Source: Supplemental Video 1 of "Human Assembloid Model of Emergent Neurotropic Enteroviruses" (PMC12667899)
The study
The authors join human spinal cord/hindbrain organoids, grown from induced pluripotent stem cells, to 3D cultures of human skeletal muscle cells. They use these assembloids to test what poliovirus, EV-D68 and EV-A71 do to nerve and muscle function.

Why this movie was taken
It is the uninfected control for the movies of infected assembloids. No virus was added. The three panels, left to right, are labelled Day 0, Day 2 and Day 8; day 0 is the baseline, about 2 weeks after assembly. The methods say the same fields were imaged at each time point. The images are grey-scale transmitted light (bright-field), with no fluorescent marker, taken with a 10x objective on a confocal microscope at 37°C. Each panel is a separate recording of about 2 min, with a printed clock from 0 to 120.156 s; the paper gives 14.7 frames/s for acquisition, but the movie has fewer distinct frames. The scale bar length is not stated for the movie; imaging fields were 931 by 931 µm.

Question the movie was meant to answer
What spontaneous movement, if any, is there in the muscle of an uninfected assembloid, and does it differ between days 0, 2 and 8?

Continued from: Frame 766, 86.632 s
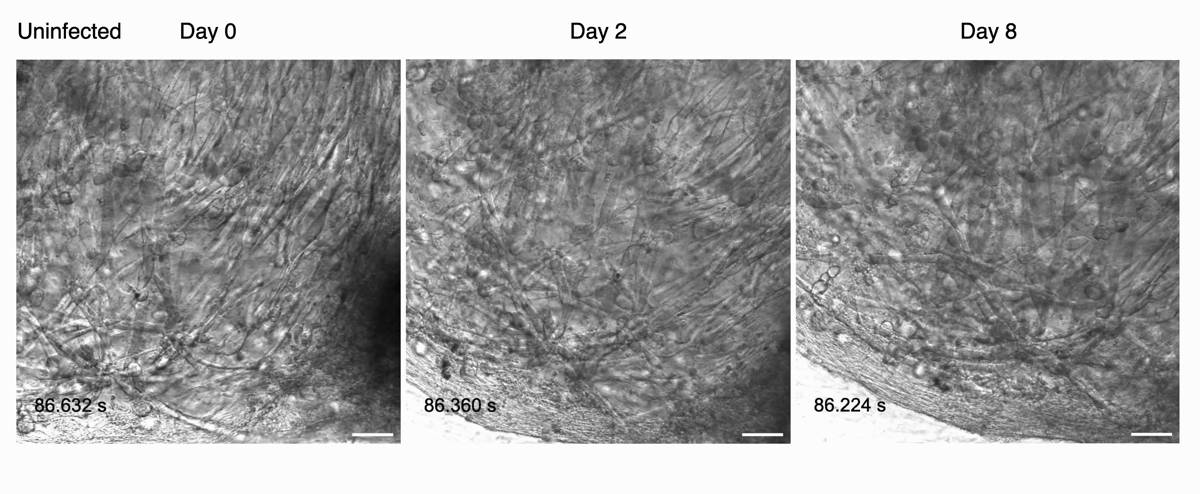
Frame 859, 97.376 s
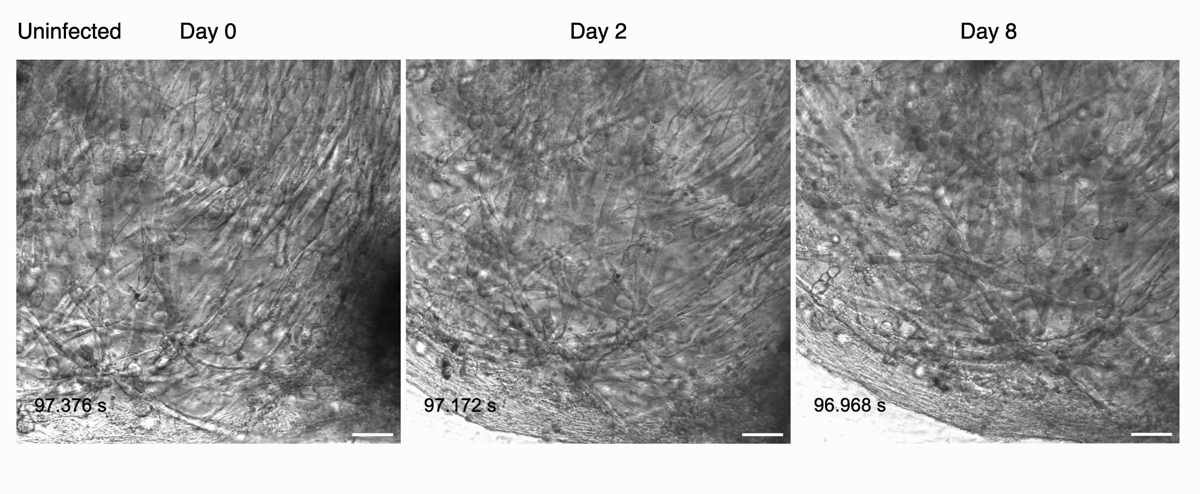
The day 8 border strand has stopped. After its beat at 86.2 s it stays in the relaxed position for the whole interval, with residual movement well under 1 µm where it had moved nearly 3 µm. The rhythm slowed steadily before it ended and the strokes did not shrink, so the probable cause is that excitation ceased, whether from a motor neuron or a pacemaker within the fibres. The rest of the muscle is not paralysed: the vesicle chain is pulled by over 2 µm at 93.8 s.

On day 0 the strip beside the edge knot is drawn in until 90 s, relaxes for about a second, and is held in from 91 to 97 s; the fibres flanking the opaque mass beat at about 1.7 per second, while those near its rim slow to one twitch every 2 s or so. On day 2 the deep parallel fibres twitch six times, most strongly near 90.7 s, and the fans are tugged by 1–2 µm.

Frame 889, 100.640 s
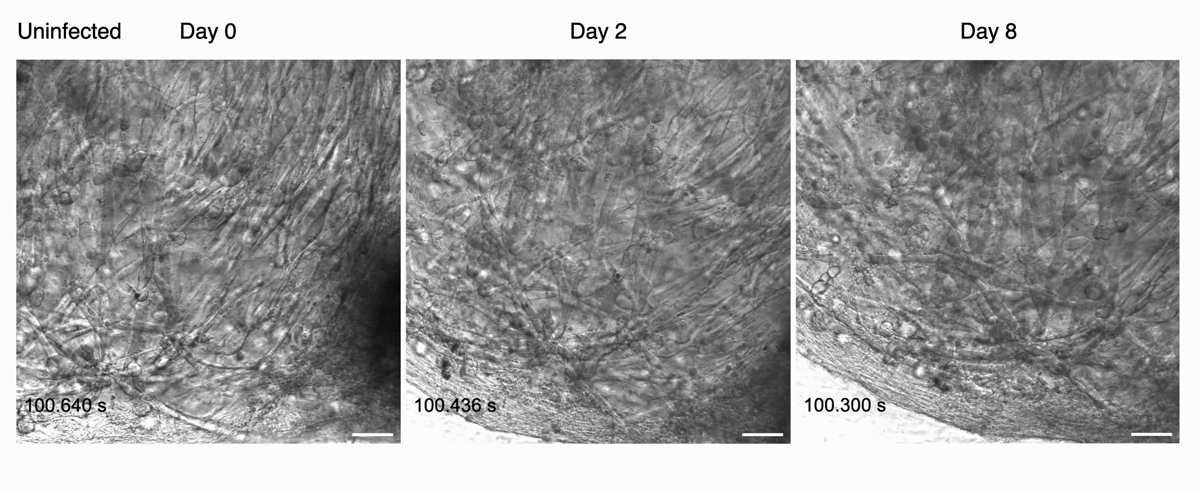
Day 8 is now nearly quiet in this field: the border strand remains silent, the long fibre beneath the knot does not contract, and the vesicle chain makes only small movements of about 1 µm. The fibres there are probably between bursts and near resting calcium.

On day 0, by contrast, the strip beside the edge knot relaxes briefly and is drawn in again at about 98 s, and the fibres flanking the opaque mass keep beating by about 3 µm. Those near its rim, spaced almost 2 s apart by now, twitch at 99.0 s. On day 2 the deep parallel fibres stay fairly quiet until a pull of 2.6 µm at 100.1 s. Over so few seconds day 8 would seem the least active, but the same tissue moved vigorously earlier, so this difference reflects the timing of bursts and not a loss of function by day 8.

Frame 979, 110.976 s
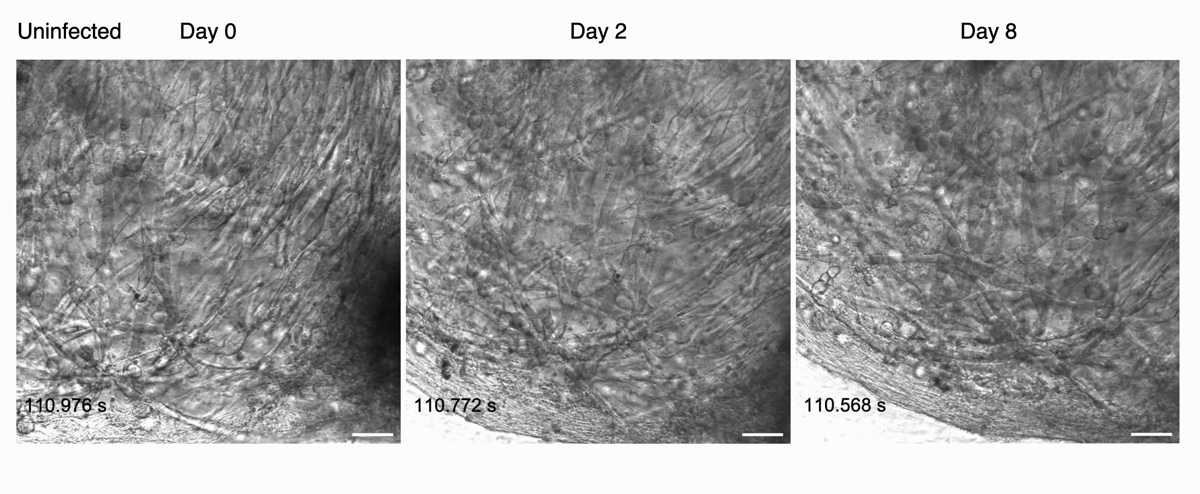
Activity moves to other groups of fibres. On day 2 the deep parallel fibres become busier, twitching eight times in 10 s, the strongest by 3 µm at 106.2 s, and small twitches also appear in a part of the tissue far from them. On day 8 the long fibre beneath the knot resumes, pulling by about 3 µm at 102.6 s and 5 µm at 110.5 s, and the vesicle chain is dragged at 105.5 and 110.7 s; the border strand stays silent.

On day 0 the strip beside the edge knot is mostly drawn in until about 107.6 s, with two short releases, and then relaxes. The fibres flanking the opaque mass slow to just over one beat per second, and those near its rim are almost still after their 99 s twitch. One group falls silent while another speeds up within the same tissue, which argues against a general change such as falling temperature or energy supply and favours separate control of each group.

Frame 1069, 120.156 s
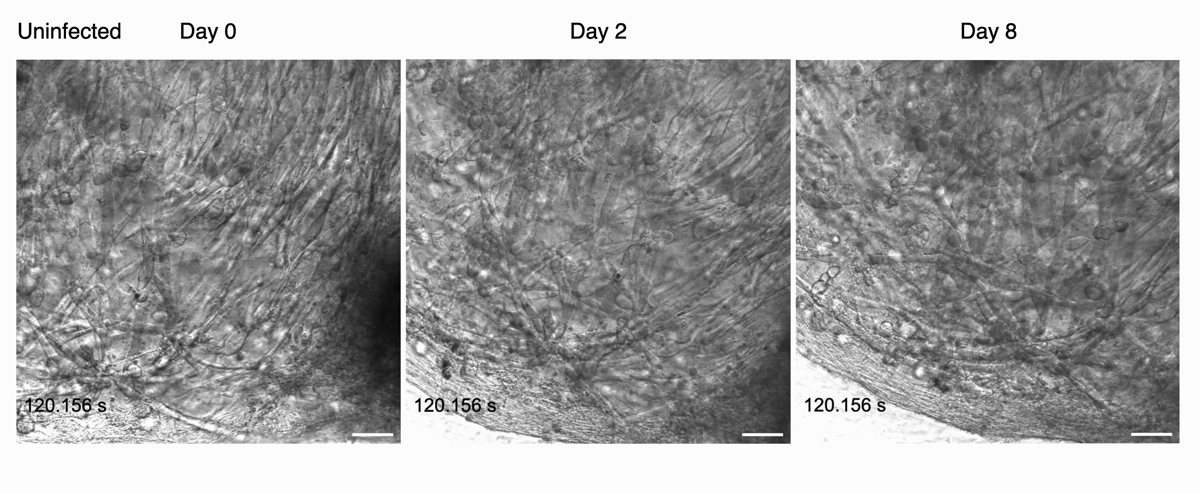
The muscle is still contracting spontaneously on all three days as the recording ends. On day 0 the strip beside the edge knot is held drawn in from 113 to 117.5 s and then relaxes; the fibres flanking the opaque mass have slowed to about one beat per second. On day 2 the deep parallel fibres twitch seven times. On day 8 the long fibre beneath the knot contracts repeatedly at 113.4 s and between 116.6 and 118.6 s, by 2–4 µm, and fibres farther along join near 118 s. The border strand has not restarted.

Over the two minutes, each day showed several groups with their own rhythm, some twitching, some holding contraction for seconds, some slowing to a stop. Uninfected muscle therefore keeps its ability to contract to day 8. In human muscle joined to spinal cord tissue, blocking acetylcholine receptors stops such movement (PMC12590865, PMC7599749), so nerve drive is likely; adding a blocker here would test it.

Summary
In a working motor unit, motor neuron firing releases acetylcholine, the muscle fibre depolarises and releases stored calcium, and actin and myosin shorten it until calcium is pumped back. Bright-field shows only the shortening, and the uninfected muscle shortens spontaneously on days 0, 2 and 8. Movements are small, mostly 1.5–5 µm and up to about 8 µm, and local. On day 0, fibres near the rim of the opaque mass twitch about once a second until 99 s, fibres flanking the mass start beating at 48.5 s, and a strip beside an edge knot moves about 4 µm and is held drawn in for up to about 7 s. On day 2, deep parallel fibres twitch irregularly, some 60 times in two minutes, each for about a third of a second. On day 8, a strand inside the border layer beats nearly twice a second, slows to about once a second and stops after 86 s, while a long fibre beneath the dense knot contracts in bursts to the end. The groups run on largely independent timing, as separate motor units would, although self-exciting fibres could look similar.

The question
The movie answers it: there is clear spontaneous movement on all three days, and it is preserved at day 8. The average local displacement is similar (about 0.75, 0.74 and 0.80 µm on days 0, 2 and 8), but the pattern differs: sustained and rhythmic on day 0, brief irregular twitches on day 2, a fast rhythm plus bursts on day 8. One field and two minutes per day cannot show that these patterns are changes with age. In the three companion movies of infected assembloids the muscle moves on days 0 and 2 but is almost still on day 8 (about 0.2 µm), so the persistence here makes that stillness meaningful as loss of movement. It does not say whether neurons, synapses or muscle failed. Human muscle cultured without neurons usually does not contract spontaneously (PMC7909653, PMC12590865), which favours nerve drive, but this movie does not test it.

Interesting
1. Two rhythms slow gradually and then stop or almost stop: the day 8 border strand, with undiminished strokes, and the day 0 rim fibres. Declining motor neuron discharge is a plausible cause; a pacemaker within the fibres is another. Calcium imaging of neurons and fibres together, then curare, would separate them.

2. Fibres converge on shared knots on all three days. The knots move by 1–4 µm when their fibres pull, so they are yielding junctions that pass force on; whether they resemble tendon is a guess. Cutting one fibre with a laser and measuring recoil, and staining for adhesion proteins and matrix, would test it.

3. The compact layer of thin cells along the free edge on days 2 and 8 is tugged by 1.5–2 µm. It might be fibroblasts or unfused myoblasts and may limit the muscle's travel. Staining for desmin, myosin and fibroblast markers, then loosening it with mild collagenase, would test this.

4. Rounded cells or vesicles among the fibres, including the day 8 chain, are dragged as passive markers of nearby contraction. They could be unfused or dying cells, or vacuoles; viability dyes and caspase staining would distinguish these.

